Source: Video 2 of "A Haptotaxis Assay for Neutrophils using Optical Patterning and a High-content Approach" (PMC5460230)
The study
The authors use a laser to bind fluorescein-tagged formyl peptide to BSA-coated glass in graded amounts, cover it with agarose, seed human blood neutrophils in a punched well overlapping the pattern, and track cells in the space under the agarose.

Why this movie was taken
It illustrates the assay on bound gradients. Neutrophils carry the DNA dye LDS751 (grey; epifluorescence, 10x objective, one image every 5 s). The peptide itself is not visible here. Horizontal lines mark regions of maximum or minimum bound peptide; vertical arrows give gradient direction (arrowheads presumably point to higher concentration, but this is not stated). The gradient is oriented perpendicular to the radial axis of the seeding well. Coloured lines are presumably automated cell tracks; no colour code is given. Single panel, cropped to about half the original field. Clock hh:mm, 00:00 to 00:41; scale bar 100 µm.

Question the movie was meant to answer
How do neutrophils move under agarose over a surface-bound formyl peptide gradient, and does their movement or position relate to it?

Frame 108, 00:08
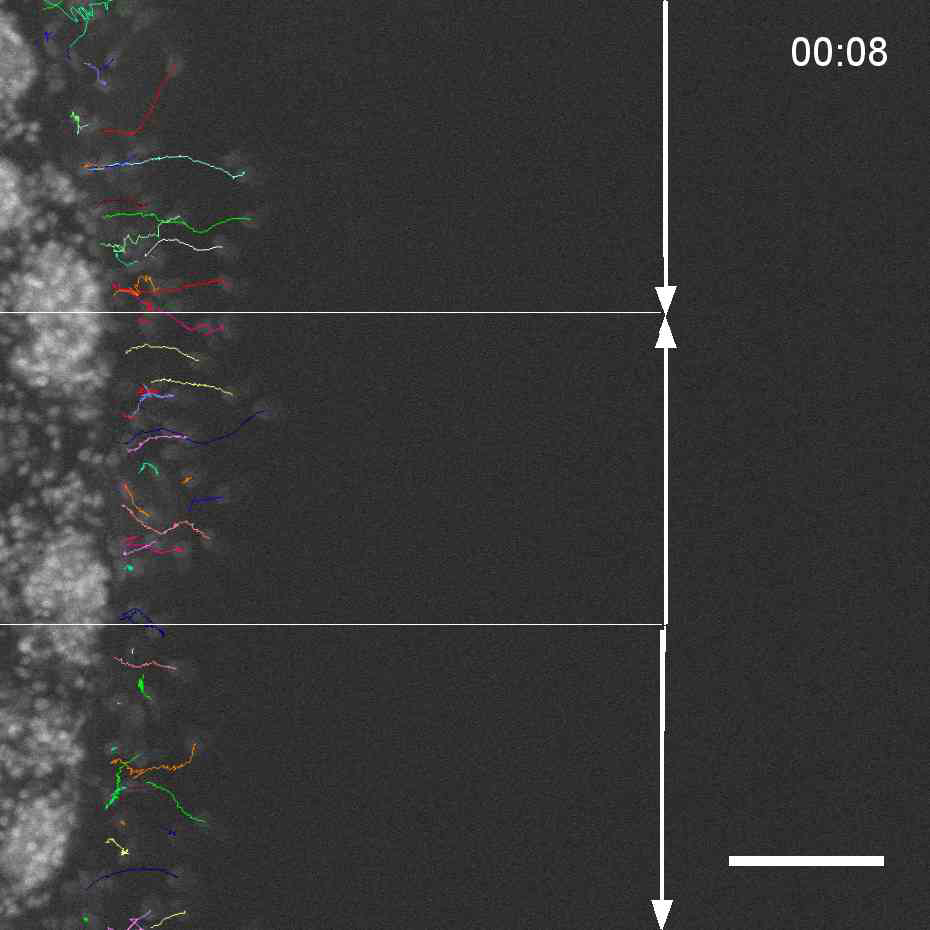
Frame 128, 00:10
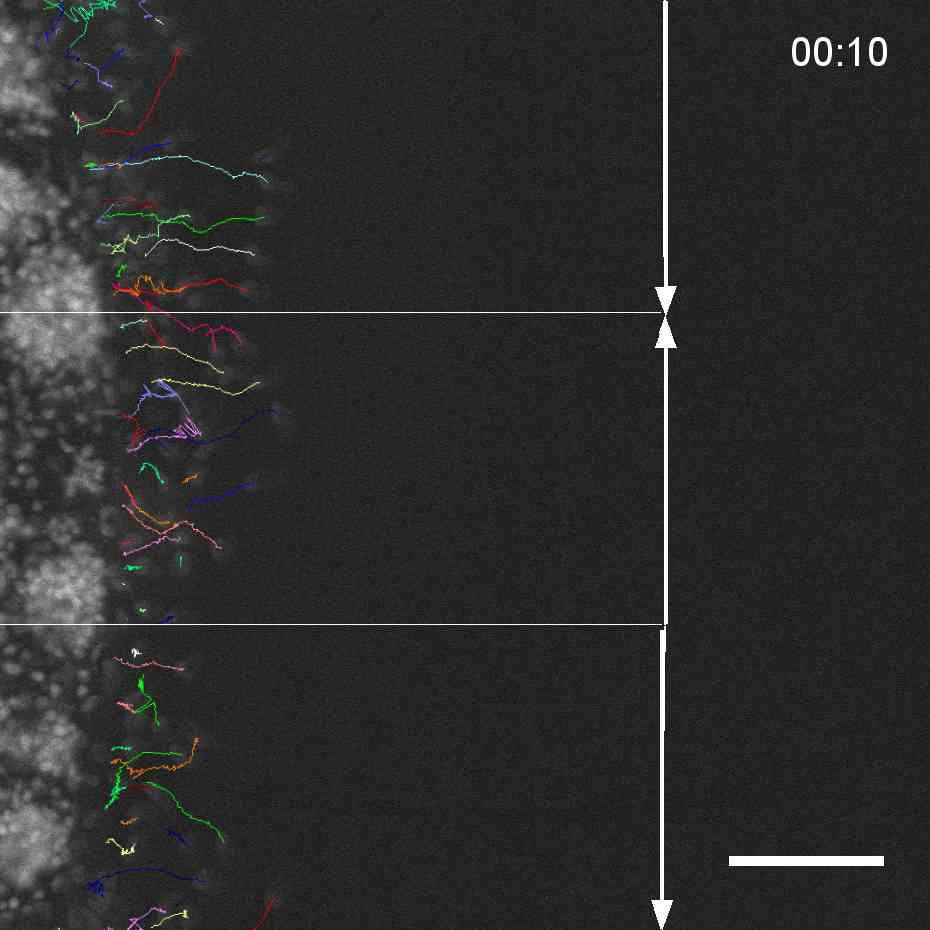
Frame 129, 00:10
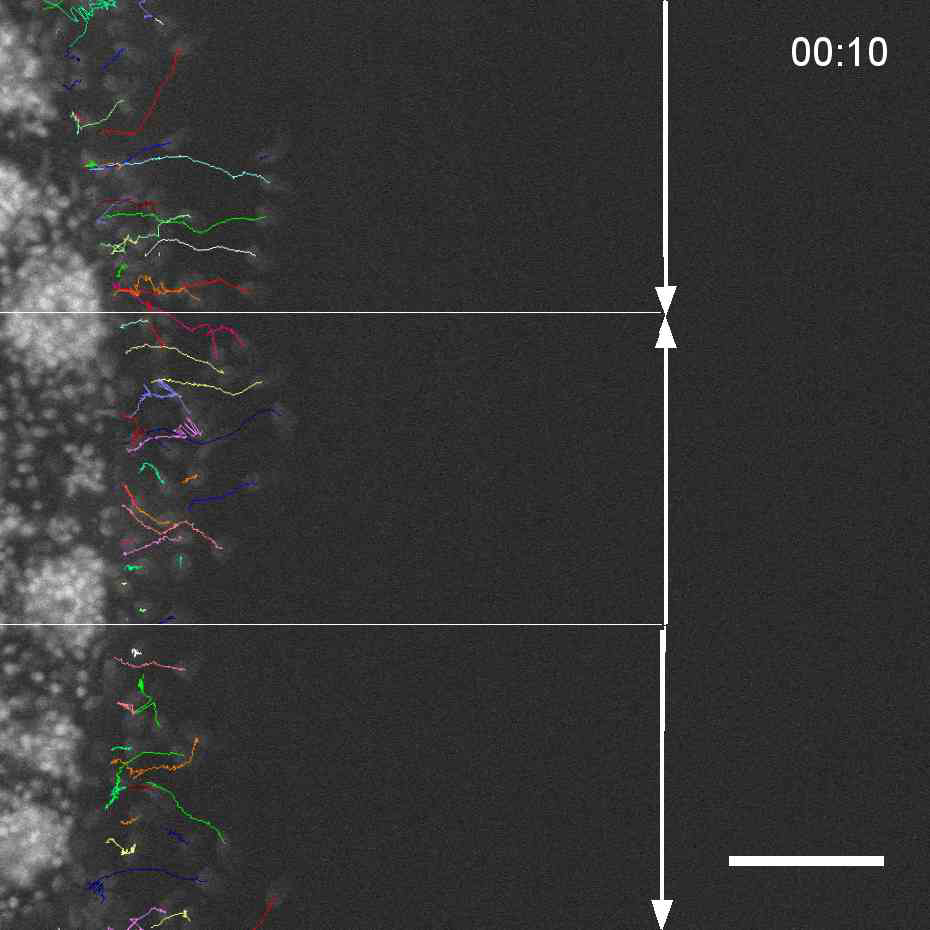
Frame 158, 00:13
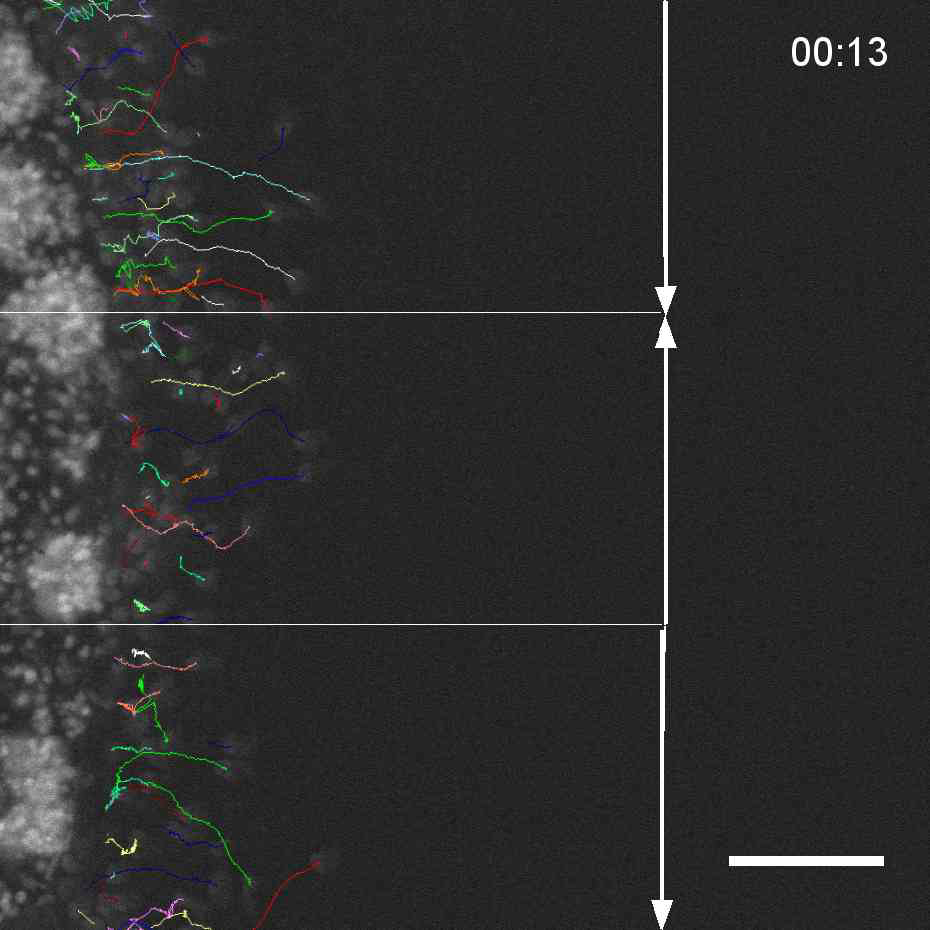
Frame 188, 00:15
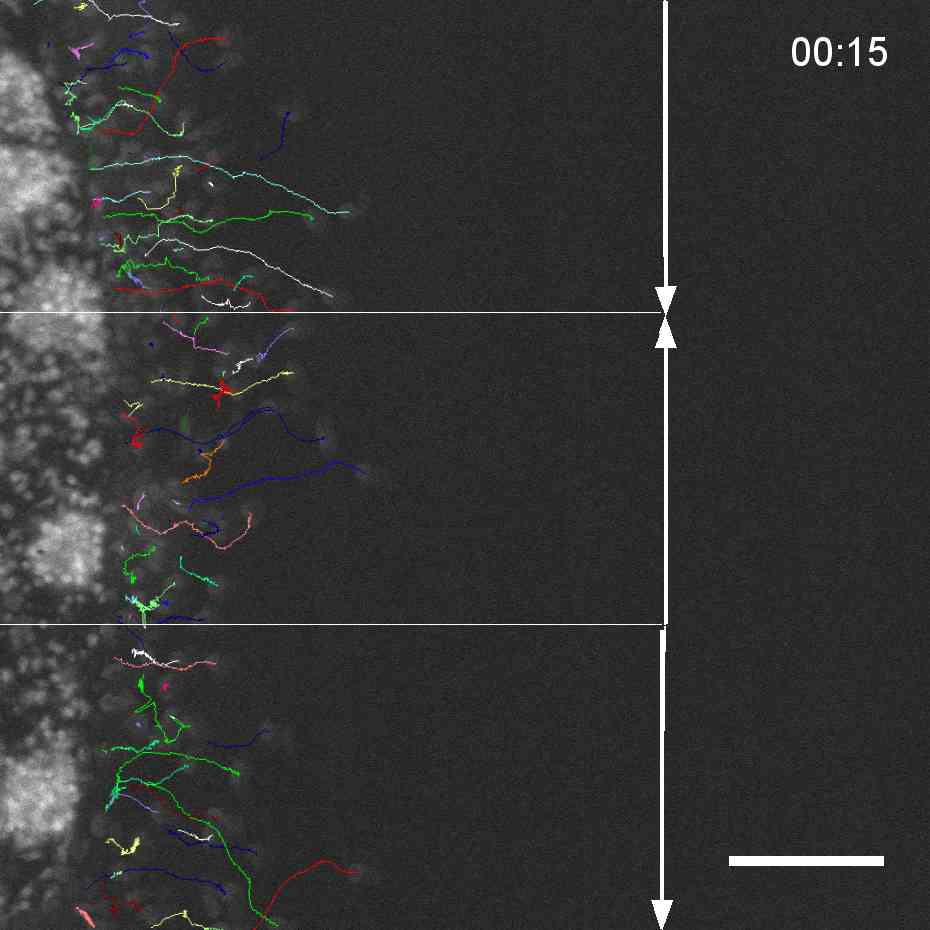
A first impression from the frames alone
The invasion front has a lasting notch roughly centred on the presumed peptide minimum. The frames show tracks near the minimum reaching clearly less far than tracks in the bands either side. At about 00:08-00:16 the neighbouring leaders are roughly twice as far from the margin, and the deficit is still visible around 00:24-00:28 before it partly fills in. The short zone lies on both sides of the minimum line, so it is not simply the lower part of the field lagging. The notes compare entry and cell counts but do not describe this front shape. If it is real, bound peptide may set how readily cells enter, or how far they penetrate (haptokinesis), without steering them sideways. Uneven loading, agarose sealing or the cluster beside the minimum could also produce it, and the movie contains only one full minimum.

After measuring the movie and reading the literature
Neutrophils lag where bound peptide is lowest
In this one movie, white blood cells crawling under a gel advance less far along the one complete strip with the least surface-bound bacterial peptide, which fits the source paper's finding that fewer cells enter, and cells move slightly more slowly, where peptide is low.

What speaks against a peptide cause comes first. The movie holds one complete minimum. If the pattern is symmetric, the top edge is a second, and cells there do not lag similarly. The pattern cannot be shifted and there is no movie of the non-formylated control. Entry was lower at the minimum than at the maximum, but not significantly (15 against 43 over twice the length, p=0.27), and lower still on the flank below.

The front shape itself is real. With drawn tracks masked, the least advanced of 12 bands touched the minimum line in 42 of 44 sampled frames, though successive frames are not independent. During frames 100-200 leaders there stood at 36-41 µm, against 59-97 µm in the other ten bands. The dip narrows later: both bands beside the line were the lowest two in 9 of 11 frames early, but in 1 of 15 late, when the second maximum had also fallen back. Having fewer cells does not by itself explain it: in 6 of 6 frames, equal-sized samples from the maximum had longer leaders. Brightness of the loaded well did not predict the front, and the peptide pattern fitted best unshifted.

The clearest behavioural difference is close to the well. Within 10-30 µm of the margin, early cells moved outward at 1.64 µm/min at the minimum (22 tracks) and 4.01 at the maximum (57). Farther out, or later, the intervals overlapped. There was no overall drift up the gradient in 463 tracks; the sideways motion looks like fanning out from a curved well.

The first reader's idea, that bound peptide sets entry and penetration without steering, is therefore plausible and only partly supported: about 60% as main cause. Video 5 agrees on direction, with shorter fronts on uniform low peptide (59-81 µm against 80-103), but its uniform low half also has a local gap, so supply or sealing remains a live rival.

The paper already has the substance. Figure 2c shows an almost empty lane at the minimum, Figure 2b the density trend and its flat control, Figure 8 lower entry on low peptide, and S3 slightly slower steps. Figures 5 and S5 show motion mainly radial. The authors explain the density by penetration rate plus accumulation. Undirected stimulation by a bound cue is also known for dendritic cells on CCL21 (PMC5098208). What remains is a time course of front distance and a hint of an early delay, from a single minimum. Real, but ordinary.

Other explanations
1. Local supply, agarose sealing or the neighbouring cluster (about 35% as main cause). For: the top-edge minimum does not lag; entry does not follow peptide band by band; in Video 5's uniform low half, density dips to 2 against 6-9 per 100 µm and the front to 39-42 against 42-51 µm, so dips arise without a gradient. Against: well brightness does not predict the front; phase matches. Sealing is untestable here.
2. Fewer cells giving a shorter extreme: rejected as sole cause, 6 of 6 frames.
3. Sideways steering away from the minimum: not supported overall. Up-gradient drift over 463 tracks was -0.12 µm/min (-0.27 to 0.03). Just above the minimum -0.09 (-0.29 to 0.15); below it +0.41 (0.16-0.69), but the top segment drifts down-gradient by 0.40, which is what fanning out from a curved well would give.
4. Display or overlay artefact: under 3%; present with tracks masked and in raw frames.

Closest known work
PMC5460230 (source, opened, nearest): same cells, ligand and assay; cell density, entry and speed rise with bound peptide, and Fig 2c shows the empty lane. Left as new: only the front-distance time course and a hint that the lag arises in the first 30 µm.
PMC5098208 (opened, passages): laser-bound CCL21 patches make dendritic cells migrate more efficiently without direction; same haptokinesis idea, different cell and ligand, no well-exit front.
PMC5361430 (opened, passages): neutrophil number and leading-front distance under agarose; soluble fMLP, not bound.
PMC4378366 (opened, passages): review of substrate-bound gradients; no such front in the passages.
PMC3247092 (opened, passages): leukocyte haptokinesis under drugs in collagen; no patterned ligand in the passages.

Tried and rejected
First front measure by intensity included white track lines and a poor margin at the field edges; redone. First Video 5 count was contaminated by the drawn line and stray cells; redone. Video 4 counts are dominated by its drawn line; unused. Unmatched forward speeds by region mix distances from the margin; replaced by distance-matched ones with track-level intervals. My first report treated lower entry at the minimum as shown; raw counts do not reach significance, so that is withdrawn. Entries come from fragmented automatic tracks and are relative only.

